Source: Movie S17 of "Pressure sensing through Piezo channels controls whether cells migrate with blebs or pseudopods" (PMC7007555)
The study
The authors use a "cell squasher", a plunger pressing on an agarose overlay, to apply defined uniaxial loads to Dictyostelium amoebae migrating beneath it on glass towards cyclic AMP. They film cell shape, projections (pseudopods and blebs) and fluorescent reporters, and test mutants in candidate stretch-operated channels.

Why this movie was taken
It is part of the tests on cells lacking the single Dictyostelium Piezo channel (pzoA knockout). Red is RFP-myosin II, reporting where this motor protein is in the cell. Single panel, one main cell; the labels "No load" and "Load applied" mark the two phases. In the matching experiment the overlay is 0.5% agarose and the load 400 Pa. The printed clock runs from 0 to 2 min 20 s, apparently about 2 s per distinct frame. Scale bar 15 µm. The supplied caption is empty; genotype and marker are inferred from the file number, the text and the red colour.

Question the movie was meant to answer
In a cell without Piezo, does the distribution of myosin II or the cell's shape change when load is applied, and if so, how?

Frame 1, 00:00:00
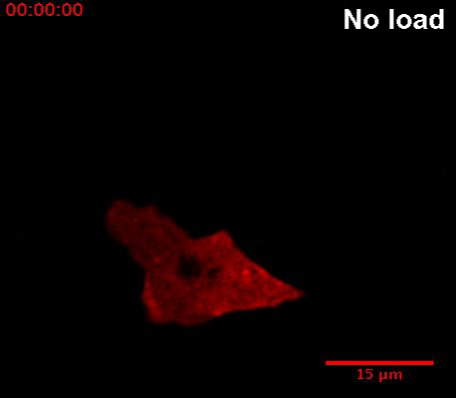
This is a single Dictyostelium amoeba, apparently a pzoA knockout lacking the species' only Piezo channel, crawling under soft agarose on glass towards cyclic AMP. Such a cell normally moves by pushing its front out, either with actin polymerisation (pseudopods) or with cytoplasmic pressure that detaches membrane from cortex (blebs). Myosin II assembles into filaments on the cortical actin at the rear and sides, where it retracts the tail, suppresses stray projections and generates the pressure that drives blebs. In other work, wild-type Dictyostelium squeezed into very shallow channels favours blebs and concentrates myosin II at the cortex (PMC5051935); the test here is whether load still has such effects without Piezo.

Before loading, the cell is already polarised. RFP-myosin II is sparse in the blunt lobe, which is probably the leading projection, and richer in the body and the tapering tail, about 30 µm from the lobe's tip. Much of it is still diffuse in the cytoplasm, with only modest enrichment along the tail's edges and at one flank corner, so the cortex seems partly engaged rather than strongly contracted. The rounded myosin-free areas in mid-cell are probably the nucleus and vacuoles. One frame cannot confirm the direction of travel or tell whether the lobe is a pseudopod or a bleb.

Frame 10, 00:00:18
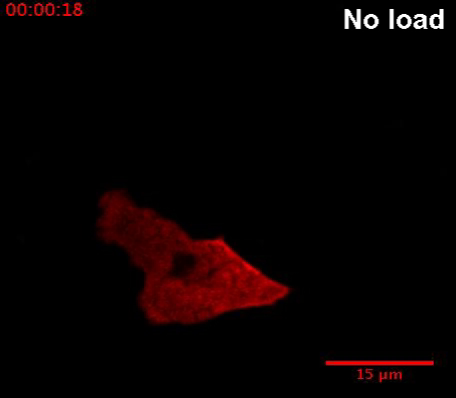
The cell is migrating, with its front extending as its rear contracts, which confirms the polarity inferred earlier. The low-myosin lobe pushes outward while the tail tip draws in behind it, each by roughly 2 µm in 18 s, or about 6 µm/min. The lobe advances gradually and its margin becomes uneven, which fits actin-driven pseudopod growth better than the sudden rounded bulge of a bleb, although without an actin or membrane marker this remains an inference.

Myosin II builds up along one rear flank, where a continuous cortical band sharpens between the flank corner and the tail. Relative to the nearby cytoplasm the band rises steadily from about 0:04 to 0:16, as that corner flattens slightly; the whole cell also brightens uniformly by about a tenth at 0:16, which is an imaging step and not recruitment. Meanwhile the enrichment at the opposite flank corner fades. Myosin filaments are probably assembling on the cortical actin there and helping to pull the rear in. This cortical enrichment arises without load or, apparently, Piezo, so any load response must be judged against a baseline that already fluctuates.

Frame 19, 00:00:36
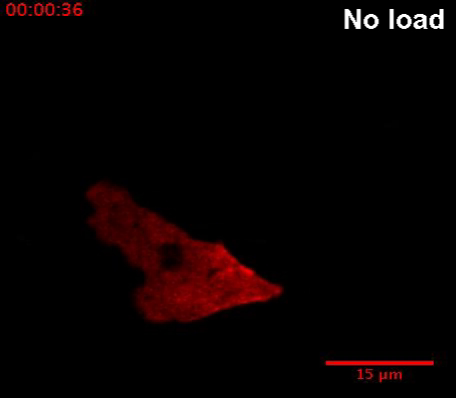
The cell keeps migrating without load, still driven by steady frontal extension: the low-myosin lobe advances another 2 µm or so in 18 s, its margin splitting into small lobules, and the large myosin-free compartment moves forward by a similar distance. The gradual advance with no sudden rounded bulge again favours a pseudopod. The tail tip retracts only about 1 µm, so the cell lengthens slightly, while the flank corner draws inward by a similar amount.

Myosin II reorganises at the rear rather than simply accumulating. The smooth band along the rear flank becomes uneven from about 24–28 s, leaving a bright patch midway to the tail, where the edge bows out slightly, and a mottled region just inside it. At the same time a second cortical band begins on the opposite rear edge: from about 0:28, and clearly by 0:32, myosin rises along the part nearest the tail. Both sides of the tail are therefore enriched together. Filaments are probably turning over and regrouping as the cortex contracts, although a slight change in focal plane bringing more cortex into view could add to the mottling. The rear bias persists, so polarity is stable even though local cortical myosin rearranges within seconds.

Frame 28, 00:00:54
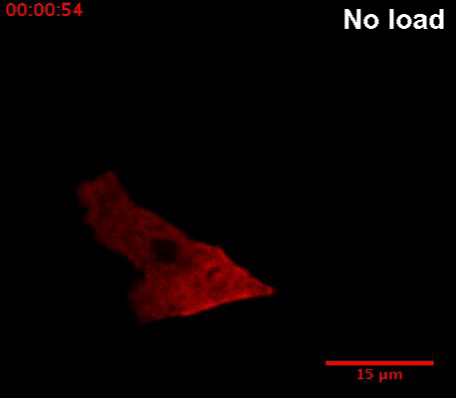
The cell keeps migrating without load, while its rear myosin partly hands over from one side to the other. The bright patches on the previously enriched flank persist to about 44 s and then weaken, as that flank loses its bulge and straightens. The cortical band on the opposite rear edge, already present near the tail, strengthens and spreads toward the side lobe, reaching it by about 52 s, and this edge also straightens. Because both edges are enriched together for roughly 10 s, the change is a gradual overlap rather than a clean switch. Filaments are probably disassembling on one side and assembling on the other, with local tension pulling the new edge taut, although a slight focus change could contribute.

The tail retracts about 1 µm and the front advances slightly more, a little slower than before, its margin notched into two small lobules. The myosin-poor side lobe also extends into a sharper corner, possibly a second, weaker projection. No sudden rounded bulge suggests blebbing. The baseline before loading therefore includes shifting cortical myosin and gradual shape change.

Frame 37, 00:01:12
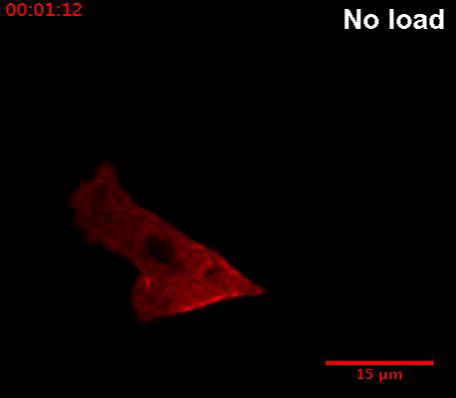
The unloaded cell keeps migrating, with its rear now contracting along both flanks. The RFP-myosin II band on the recently enriched rear edge persists and sharpens, while uneven cortical myosin returns to the opposite flank from about 1:00 and its shoulder flattens. The earlier shift was therefore a fluctuation rather than a lasting switch of sides. This shared contraction probably helps draw in the tail, which retracts about 1.3 µm as the myosin-poor front advances a similar distance and broadens into a ragged, multi-lobed margin, consistent with pseudopod growth.

The side lobe stalls and rounds rather than growing into a second front. From about 1:04 a short myosin streak brightens at its base, just inside the concave notch, which partly fills outward. Myosin may be restraining the lobe; alternatively, the streak could be old cortex left behind a small bleb. Without an actin or membrane marker, the two cannot be separated.

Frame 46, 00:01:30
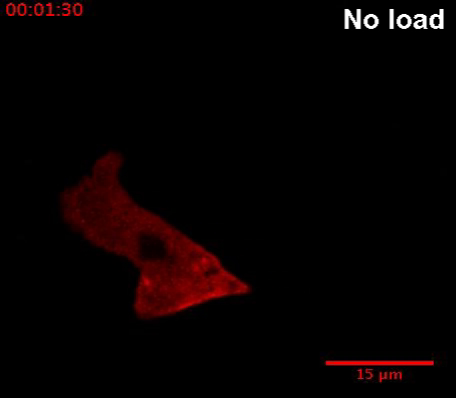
The unloaded cell is retracting its rear faster: the tail tip draws in steadily by a little over 2 µm in 18 s, compared with about 1.3 µm before, while the front advances 1–1.5 µm. The RFP-myosin II band along the rear edge persists, dimming slightly by the end, and patchy myosin remains at the opposite shoulder. Contraction on both flanks is probably pulling the tail in, although weakening adhesion to the glass could also speed it up.

The side lobe is now being withdrawn. Its rounded outer edge flattens, mainly after 1:24, until the membrane lies close to the myosin streak, which hardly moves. This fits myosin restraining a failed projection, but a healing bleb is not excluded.

At the front, the low-myosin projection beside the main lobe grows from a point into a rounded finger, mostly by 1:20, then lengthens slowly and bends. Growth over several seconds favours a narrow pseudopod, but its rounded tip leaves a small bleb possible even before load.

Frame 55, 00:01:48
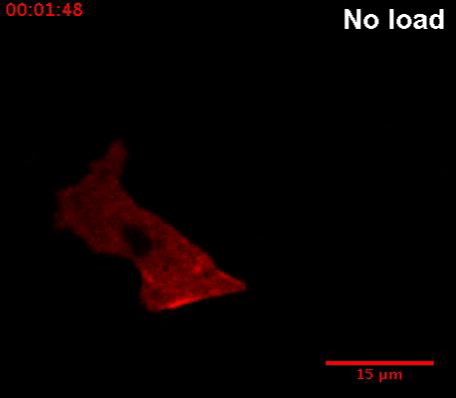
The unloaded cell is still migrating, but rear contraction now shifts toward the side lobe. RFP-myosin II, previously spread along the rear edge, concentrates from about 1:36–1:40 into a shorter, brighter cortical band beside that lobe, whose outer corner pulls in about 1.5 µm while the tail tip retracts only about 0.7 µm. Filaments are probably assembling or being gathered there as the cortex shortens. The streak at the notch fades by about 1:40 although the lobe keeps withdrawing, so it is unlikely to be the main driver suggested earlier.

The large myosin-free compartment moves forward about 2.5 µm, so contents advance faster than the tail. The front's finger gradually lengthens and sharpens while a smaller lobule forms at its base, favouring pseudopod growth over blebbing.

A small myosin-free space beside the tail-side flank widens toward the edge, where the outline dents at about 1:40, and then shrinks to a small dot that persists from 1:42. It could be a contractile vacuole discharging and only partly emptying, but movement out of focus would look similar.

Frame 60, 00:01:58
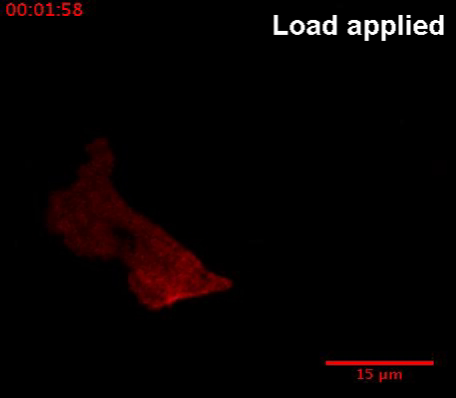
The load has just arrived, and the first loaded frame shows a mechanical disturbance rather than a myosin response. Until 1:56 the cell crawls as before, its tail drawing in only about 0.6 µm, but at 1:54 it dims abruptly, by about 15% at the front and 5% at the rear. That is too fast for bleaching and uneven enough to suggest a focus change, perhaps as the plunger first touches the overlay. By 1:58 front, side lobe and tail tip have all moved about 1.5 µm the same way within 2 s. That is too fast and too uniform for crawling, so the overlay probably dragged or displaced the cell. The side lobe also rounds outward, sharpening the notch. The large myosin-free compartment narrows, but it had already been looking smaller before the label changed, so focus explains this at least as well as squeezing.

RFP-myosin II is not recruited to the cortex. The rear band beside the side lobe weakens to a shorter patch, but it was fading before load, so Piezo-dependence cannot be judged yet. No clear bleb appears; the finger's tip had become knobbly by 1:54.

The small myosin-free dot near the tail becomes rounder and clearer from 1:50, consistent with a contractile vacuole refilling.

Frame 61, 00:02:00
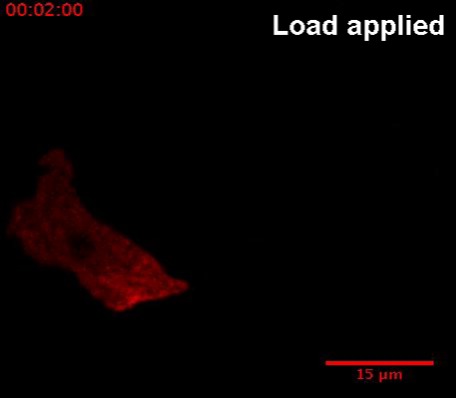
The load is still moving the cell bodily, so this interval shows mechanical displacement rather than migration. Front, body and tail shift together by about 6 µm in 2 s, roughly 30 times the earlier crawling speed and oblique to the cell's long axis. Overlay or stage movement probably carries it, and its adhesions may have slipped if the glass stayed still.

Within that displacement, the cell deforms modestly. The notch beside the side lobe largely fills and the lobe's rounded bulge merges into a smoother flank. The myosin-free compartment becomes rounder but no larger, so its reduced size persists. The finger's tip hooks sideways, probably bent by the overlay, with no clear bleb. The small space near the tail is no longer distinct, but a focus change could hide it.

RFP-myosin II keeps its rear bias. The tail-side band looks shorter and more diffuse, with no new cortical recruitment, but four seconds or less under load is too early to call this a Piezo-dependent failure.

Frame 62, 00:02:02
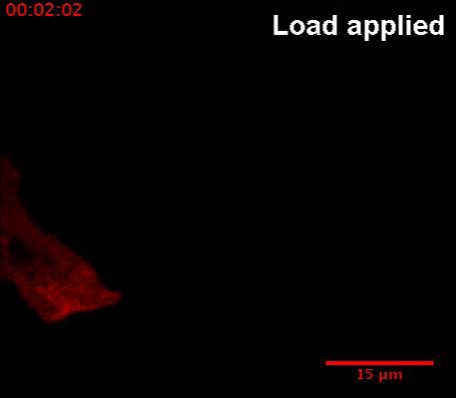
The loaded cell is still being carried bodily, and faster than before: its tail and side lobe move together by about 9–10 µm in 2 s, against 5–6 µm in the previous interval. Crawling cannot explain this; the shifting overlay or stage probably carries the cell. Much of its front has now left the field, so any bleb or pseudopod there can no longer be judged.

The myosin-free compartment and the visible part of the front shift somewhat less than the tail, so the cell looks slightly shortened, but motion during the scan could skew it this way. The compartment also becomes irregular and new faint myosin-poor gaps appear behind it, perhaps organelles displaced by squeezing or brought into the focal plane.

RFP-myosin II stays concentrated at the rear, in a continuous band from side lobe to tail and a patch on the opposite shoulder. The band looks softer and dimmer, probably from motion or defocus, so there is no evidence of new cortical recruitment yet.

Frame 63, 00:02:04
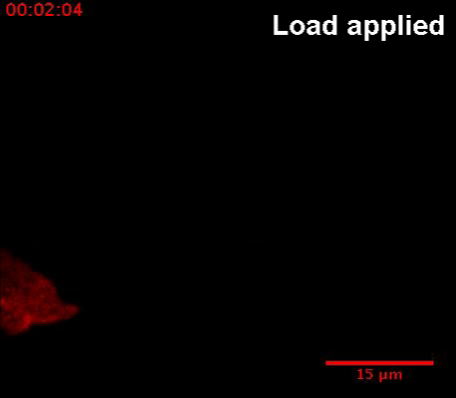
The cell is still being carried bodily under load, but more slowly: the tail and rear shoulder move together by about 6 µm in 2 s, against 9–10 µm before. The disturbance from the overlay or stage may be settling. The front and the large myosin-free compartment have now left the field, so only the rear can be read.

The rear keeps its outline apart from the side lobe, whose corner rounds and shifts about 1 µm less than its surroundings, deepening the notch beside the tail. Squeezed cytoplasm could be filling the lobe, but uneven drag or a focus change could also round it, and a bleb cannot be confirmed.

RFP-myosin II stays on the same sites, with a band along the tail edge, a focus at the notch and a patch inside the lobe. The notch focus looks crisper as the motion slows, supporting blur as the cause of the earlier softening. No new cortical recruitment is evident about 6–8 s into loading.

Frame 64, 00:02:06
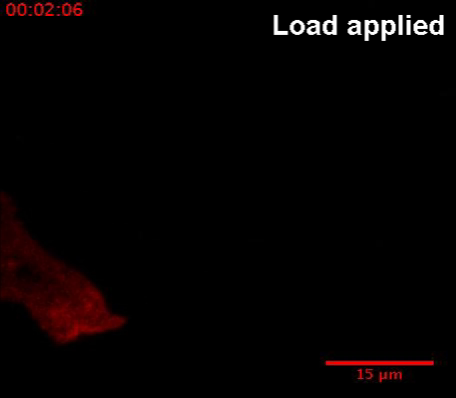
The loaded cell is now carried back across the field, so its bodily motion has partly reversed rather than settled as suggested earlier. Tail tip, notch and side lobe move together by about 7 µm in 2 s, nearly as a rigid unit. They do not retrace their path: the main sideways motion reverses while a smaller drift across it continues unchanged. Crawling cannot do this, and a simple elastic rebound of the overlay would be expected to retrace, so the stage is perhaps being re-centred while the overlay still creeps. The earlier displacement therefore need not mean that adhesions to the glass slipped.

As more of the body re-enters the field, the cell is still elongated, with a smooth flank and a myosin-poor space in mid-body, possibly part of the large compartment. The side lobe looks slightly more pointed, but no bleb is evident on the visible edges; the front remains hidden.

RFP-myosin II stays rear-biased, retaining the tail-edge band, notch focus and patch inside the lobe. Spots near the opposite shoulder look sharper, but a focus change could explain them. No broad cortical recruitment is evident about 8–10 s into loading.

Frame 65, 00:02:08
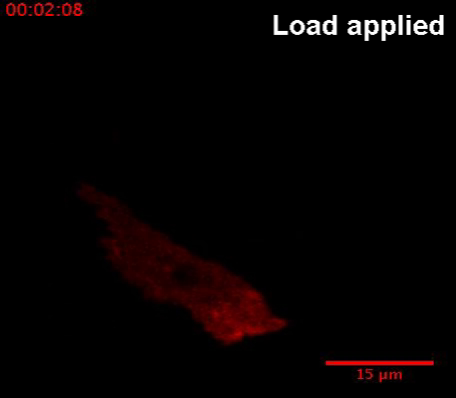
The loaded cell is carried about 22 µm back across the field in 2 s, with tail, side lobe and mid-body myosin-poor space keeping their spacing. This supports stage re-centring over an overlay rebound, and means the cell is still intact and probably still attached to the glass.

The whole cell is back in view and its polarity has survived loading, but its apparent form cannot be trusted. The front looks drawn out into a narrow finger about 34 µm from the tail, longer than at any time before load, and slants along the direction of travel. The cell moved during the scan and its front was recorded before its tail, so this is shear of the image rather than stretching or extension. The ragged flank of the front is probably distorted in the same way; no large rounded bleb stands out. The cell's footprint, which such shear hardly alters, is somewhat smaller than before load, although its faint front makes the margin uncertain. The myosin-poor space is the only obvious one and looks smaller than the large compartment before load, perhaps compressed or partly out of focus.

RFP-myosin II remains concentrated in the side lobe, notch and rear shoulder. A short patch lies on the front flank, but its onset was hidden off-field. No continuous cortical band has formed 10–12 s into loading.

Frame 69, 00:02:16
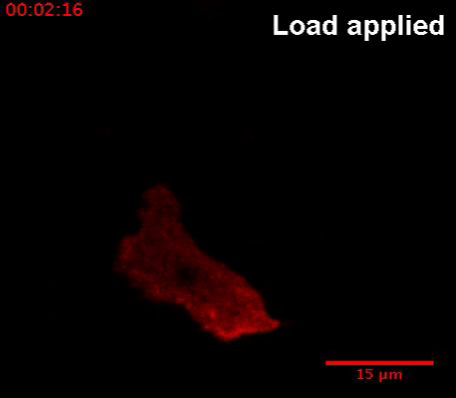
The loaded cell has settled into place and its rear myosin band returns. RFP-myosin II gathers from the notch patch into a continuous cortical band between side lobe and tail, clearest from 2:14, while the notch fills into a straighter edge. The tail tip draws in a little under 1 µm. Filaments are probably assembling along a shortening rear cortex. The whole cell also brightens by about 20% from 2:10 to 2:16, front and rear alike, which points to returning focus and could sharpen the band too. Relative to nearby cytoplasm the band is no stronger than the one this cell made unloaded at 1:44–1:48.

The front is a broad, blunt, myosin-poor lobe with a second corner beside it, and it holds this form from 2:10. The cell is now about 27 µm long, against 29 µm just before load, and its footprint is some 7% smaller, which fits a cell drawn in by the disturbance, although focus affects the faint front margin.

The front barely advances and swells no bleb, but six seconds is too short to call this arrest. Apart from weak enrichment at the front corner, myosin stays rear-biased 14–18 s into loading. Because similar bands formed without load, this one cannot be credited to it, and cell-wide cortical recruitment is not seen.

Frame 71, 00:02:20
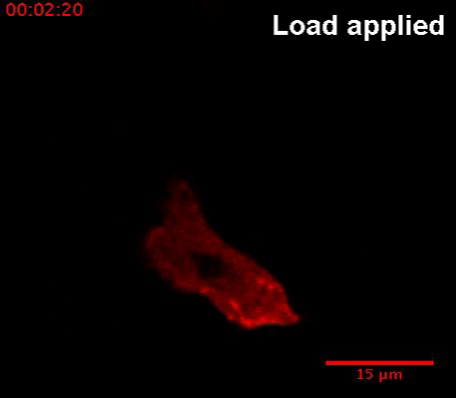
The loaded cell keeps its myosin at the rear, but much of what changes here comes from the focal plane. Within one 2 s frame, at 2:18, the myosin-free compartment grows from about 8 to 14 µm², the cell brightens and its visible outline loses about 7% of its area as the front margin turns faint. A section taken higher in the cell would do all of this together, so the apparent tapering of the frontal lobe and the drawing-in of its second corner are probably not retraction.

RFP-myosin II forms bright foci at the shoulder opposite the side lobe by 2:18, and a short streak lengthens inside the lobe by 2:20, while the lobe-to-tail band persists. Filaments may be clustering on the rear cortex, but the foci stand out from the surrounding cytoplasm only slightly more than before load, so a higher section through existing cortex could reveal them.

The whole cell shifts about 3 µm after 2:18, so the carrying had only paused.

After 20–22 s of load, no bleb and no cell-wide cortical recruitment is evident. This is too early to count as a failed response: in a companion movie of another loaded cell, carrying makes up most of the first minute, the first clear bleb comes roughly 80 s after load, and the cortical signal rises only after more than two minutes.

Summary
The Dictyostelium cell, presumably pzoA-null, migrates by extending a myosin-poor front while myosin II contracts its rear. Before load (0:00–1:56), the tail advances about 9 µm, roughly 4.5 µm/min. The front grows gradually into lobes and a finger, which suggests actin-driven pseudopods, although no actin marker confirms this. RFP-myosin II keeps its rear bias but reorganises within tens of seconds: a band builds on one rear flank by 0:16, a second starts on the opposite edge by 0:32 and dominates by 0:52, and both edges are enriched around 1:00–1:08. A side lobe stalls near 1:12 and withdraws afterwards.

Load appears at 1:58. The cell is carried bodily until about 2:10, and again from 2:20 to about 2:48, much of that time out of focus. In between, it is about 27 µm long against 29–30 µm before, with a rear myosin band no stronger than before load. The recording continues to 3:56. From 2:50 the cell is sharp again, about 25.5 µm long and stationary at its front. From about 3:10 the front extends gradually again, and by 3:48 the cell is 30 µm long and strongly polarised. The abrupt brightening at 3:04 affects the whole cell alike and is an imaging step.

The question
The movie answers for about two minutes of load. The cell shortens and broadens temporarily, then re-elongates and resumes migrating. No rounded bleb is evident in any sharply focused frame. Myosin II does change, but locally and briefly: cortical signal rises modestly around the front flank from 2:54, concentrates into a bright band along one flank at 3:16–3:32 while the new front clears of myosin, and fades by 3:36. There is no lasting enrichment around the whole cortex. In the companion Movie S7, whose genotype and marker are not labelled but whose cortical reporter resembles myosin II, a loaded cell bleds about 80 s after load, rounds up from twice as long as wide to nearly isometric, and keeps a brighter cortex. The present cell ends about 2.5 times as long as wide. The contrast fits a need for Piezo in sustained cortical recruitment and blebbing. However, S7's cortical rise became clear only after more than two minutes, a delay this recording barely reaches, and one cell of each cannot establish the point.

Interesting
Rear myosin moves between flanks without load (0:16–1:08). Opposing cortical regions might compete for filaments, or adhesion might alternate. I am confident of the redistribution, not the cause. Tracking both flanks in many cells, with myosin turnover measured by FRAP, would test this.

Myosin gathers on one flank under load (3:16–3:32), apparently without Piezo, just as the front turns and extends. Local strain might retain myosin directly, since it also accumulates along cortex stretched by aspiration in Dictyostelium (PMC3192770); alternatively this is the ordinary restraint of a side during a turn, as unloaded bands were similar. Confidence in the band is high, in its link to load low. Comparing wild-type and knockout cells after sham and real loading, with a cytosolic reference, would help.

The front pauses after loading and then resumes with gradual, pseudopod-like growth (2:54–3:56). Load may briefly halt pseudopods while this cell, lacking Piezo, never switches to blebbing. Confidence is moderate that it recovers and low that the missing channel is the reason. Longer recordings with actin and membrane markers, plus Piezo re-expression, would test it.

